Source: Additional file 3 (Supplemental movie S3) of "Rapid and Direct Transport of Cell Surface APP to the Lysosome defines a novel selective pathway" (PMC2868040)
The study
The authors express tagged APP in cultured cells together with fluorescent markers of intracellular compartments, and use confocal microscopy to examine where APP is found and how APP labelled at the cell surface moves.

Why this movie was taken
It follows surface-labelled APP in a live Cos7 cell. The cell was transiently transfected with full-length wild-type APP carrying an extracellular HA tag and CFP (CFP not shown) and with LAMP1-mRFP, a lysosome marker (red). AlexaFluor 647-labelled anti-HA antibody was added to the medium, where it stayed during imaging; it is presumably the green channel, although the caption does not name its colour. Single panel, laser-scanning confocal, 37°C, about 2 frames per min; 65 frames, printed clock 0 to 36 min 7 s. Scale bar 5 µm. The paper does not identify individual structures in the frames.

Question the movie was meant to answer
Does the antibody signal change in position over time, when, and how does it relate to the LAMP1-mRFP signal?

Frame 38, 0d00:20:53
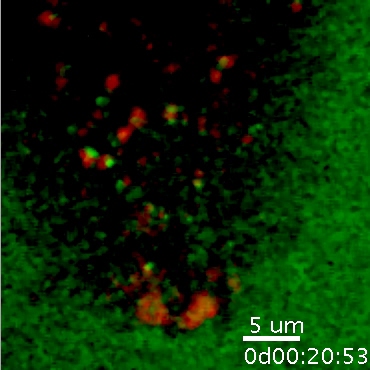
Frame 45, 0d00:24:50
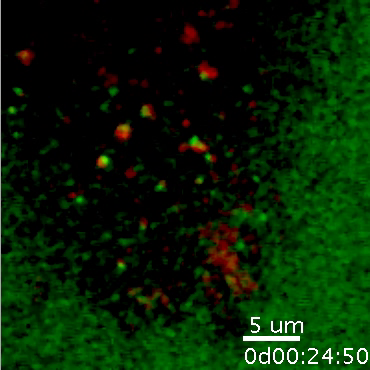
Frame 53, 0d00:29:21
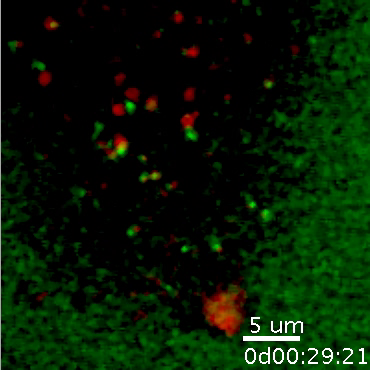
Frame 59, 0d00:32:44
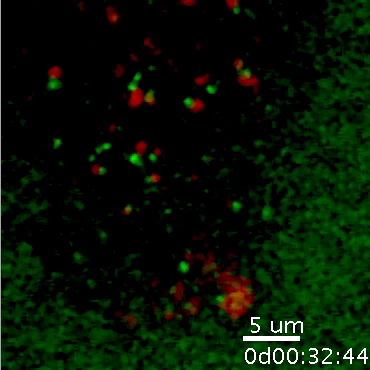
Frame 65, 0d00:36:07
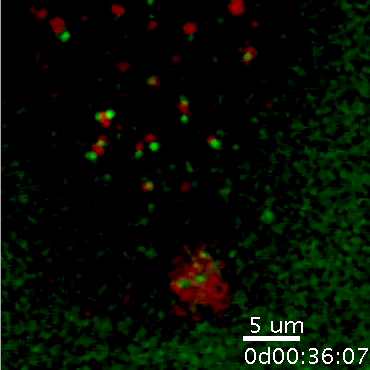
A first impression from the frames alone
An antibody punctum without a LAMP1 partner stays in one place for about 15 min while other puncta and lysosomes move. Frames: a compact antibody spot, probably present by 18:03 and clear from 22:34, sits at nearly the same place in almost every view to 36:07. It drifts by only about 0.5 µm and usually has no LAMP1 organelle on it. Interior puncta move micrometres over the same time. From 26:32 a second punctum lies about 1.5 µm away and drifts inward by about 1 µm by 31:37. The notes do not mention either. Inference: the fixed spot may be surface APP held at a substrate contact or a long-lived flat clathrin structure, an arrested endosome, or antibody stuck to the coverslip. If substrate-fixed, it is also an internal fiducial showing little lateral stage drift late in the movie, so the movement of lysosomes and of the margin mass is real. The spot could also supply the neighbouring punctum.

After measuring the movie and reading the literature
One antibody spot stays put for 25 minutes
In one cell, while lysosomes and other antibody-carrying spots move around, a single spot of antibody near the cell edge stays within about a micrometre for roughly 25 minutes; what holds it there is unknown.

What cannot be settled comes first. This movie has no clathrin, endosome or adhesion marker, no depth information, no acid wash and no time-lapse of antibody on bare glass. Everything below concerns one spot in one Cos7 cell.

Labelled surface APP builds up in moving puncta, many beside LAMP1 lysosomes. One punctum near the right margin stays put. It appears at about 11 min, earlier than first reported, and is still present at 36 min. Tracking gives 43-46 detections, while the next-longest tracks in the field have 8-15. It shifts 0.5-0.7 µm in 25 min. Undisturbed margin positions give at most 5 of 45 detections, so noise does not explain it. The second live cell has no such spot, and synthetic spots placed there were found in 40-45 of 45 frames, so one would have been seen.

The statement that it usually lacks LAMP1 is correct but incomplete. LAMP1 signal lies on it in 13 of 45 frames, all before frame 52. It is centred on the spot and exceeds every displaced path (0 of 412), and it is not bleed-through. I had read its later absence as a loss by the spot. A further test speaks against that: LAMP1 objects along the same margin fall from about 6 to 1 per frame at the same time. Local depletion or a focus change is enough. LAMP1-positive frames do not cluster into visits, and the antibody signal does not change during them.

The neighbour is real. It passes within about 1 µm in frame 51 and moves inward. It was about as bright before, and the fixed spot shows no step down, so supply is not supported.

I favour a cell-associated, tethered structure (about 60%), equally likely an arrested endocytic compartment or a long-lived surface patch. Antibody stuck to glass or debris (about 28%) remains a serious rival, because a fainter, shorter-lived spot lies in the bright bath below the cell. As a drift fiducial it gives at best an upper limit.

The paper shows unannotated dots at this margin in Fig. 7A. Figures 2, 8 and 9 and the passages read give no dwell times. The nearest opened papers report APP held at the surface when Arf6 is blocked and clathrin plaques lasting typically 2-16 min. What remains is a single timed example of a known kind of behaviour.

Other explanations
1) Antibody stuck to glass or debris under the thin cell edge, about 28%. For: a second, fainter persistent green spot at (153,347), frames about 19-33, lies in full-brightness bath outside the visible cell shadow, 9.8 SD above bath, red 0-4; it makes a track of only 7 detections. LAMP1 bodies were dense near the main spot early, so some overlap could be lysosomes passing over debris. Against: red is centred on the spot above displaced paths; the main spot drifts slowly. A thin lamella over (153,347) is not excluded.
2) Several puncta replacing each other at one place, about 10%. For: 34-s interval and weak frames 25 and 27. Against: continuous kymograph and gradual brightness change, only 1 step over 5 px.
3) Noise or compression, under 2%: uninjected margin positions in S3 give 0-5 detections of 45.
4) Late LAMP1 absence from focus drift or local LAMP1 depletion: likely contributes. Bath falls from about 100 to 30; margin LAMP1 objects fall from 6.3 to 1.1 per frame, though those left are equally bright, 49, 58, 53.
5) The spot supplies its neighbour: not supported; neighbour about as bright before contact, no step down.
6) Stage fiducial: an upper limit only. Spot and stage drift cannot be separated, and the limit needs the untested assumption that the spot is fixed to the substrate.

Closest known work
Nearest for this assay: PMC4501290 (opened at passages; same group). In live SN56 cells with Arf6-DN, APP 'appears to collect in large structures that remain at the cell surface, which fail to migrate inward'. Same: antibody-labelled APP held at the periphery. Different: mutant Arf6, SN56, βAPP, large structures.
Nearest for the behaviour: PMC2731173 (opened at passages). Clathrin plaques on the adherent surface typically last 2-16 min, long-lived structures are noted in COS cells (unpublished data), and they become stationary for over 20 min in one treated condition. Different: clathrin imaged, no APP or LAMP1.
Left as new: one timed example of a roughly 25-min fixed APP-antibody spot in a Cos7 cell without Arf6 block.
Not opened, abstracts only: PMC5511353 and PMC6148028 (flat clathrin), PMC7923692 (lysosomes at focal adhesions), PMC3653867 (APP in growth-cone adhesion).

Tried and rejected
Spot-specific loss of LAMP1: withdrawn, because margin LAMP1 objects fall in parallel (6.3, 5.7, 1.1 per frame) and other margin puncta also have little red late (frac >20: 0.00 of n=2, 0.30 of n=23, 0.11 of n=18). Discrete LAMP1 visits: not shown. Green change during LAMP1-positive frames: none. Fixed spot supplying the neighbour: not supported. Cell edge as drift reference: too noisy, rho 0.28 for steps and 0.36 for levels. Bleed-through or chroma smear: rejected. Red thresholds were chosen after looking; significance is lost at the highest.

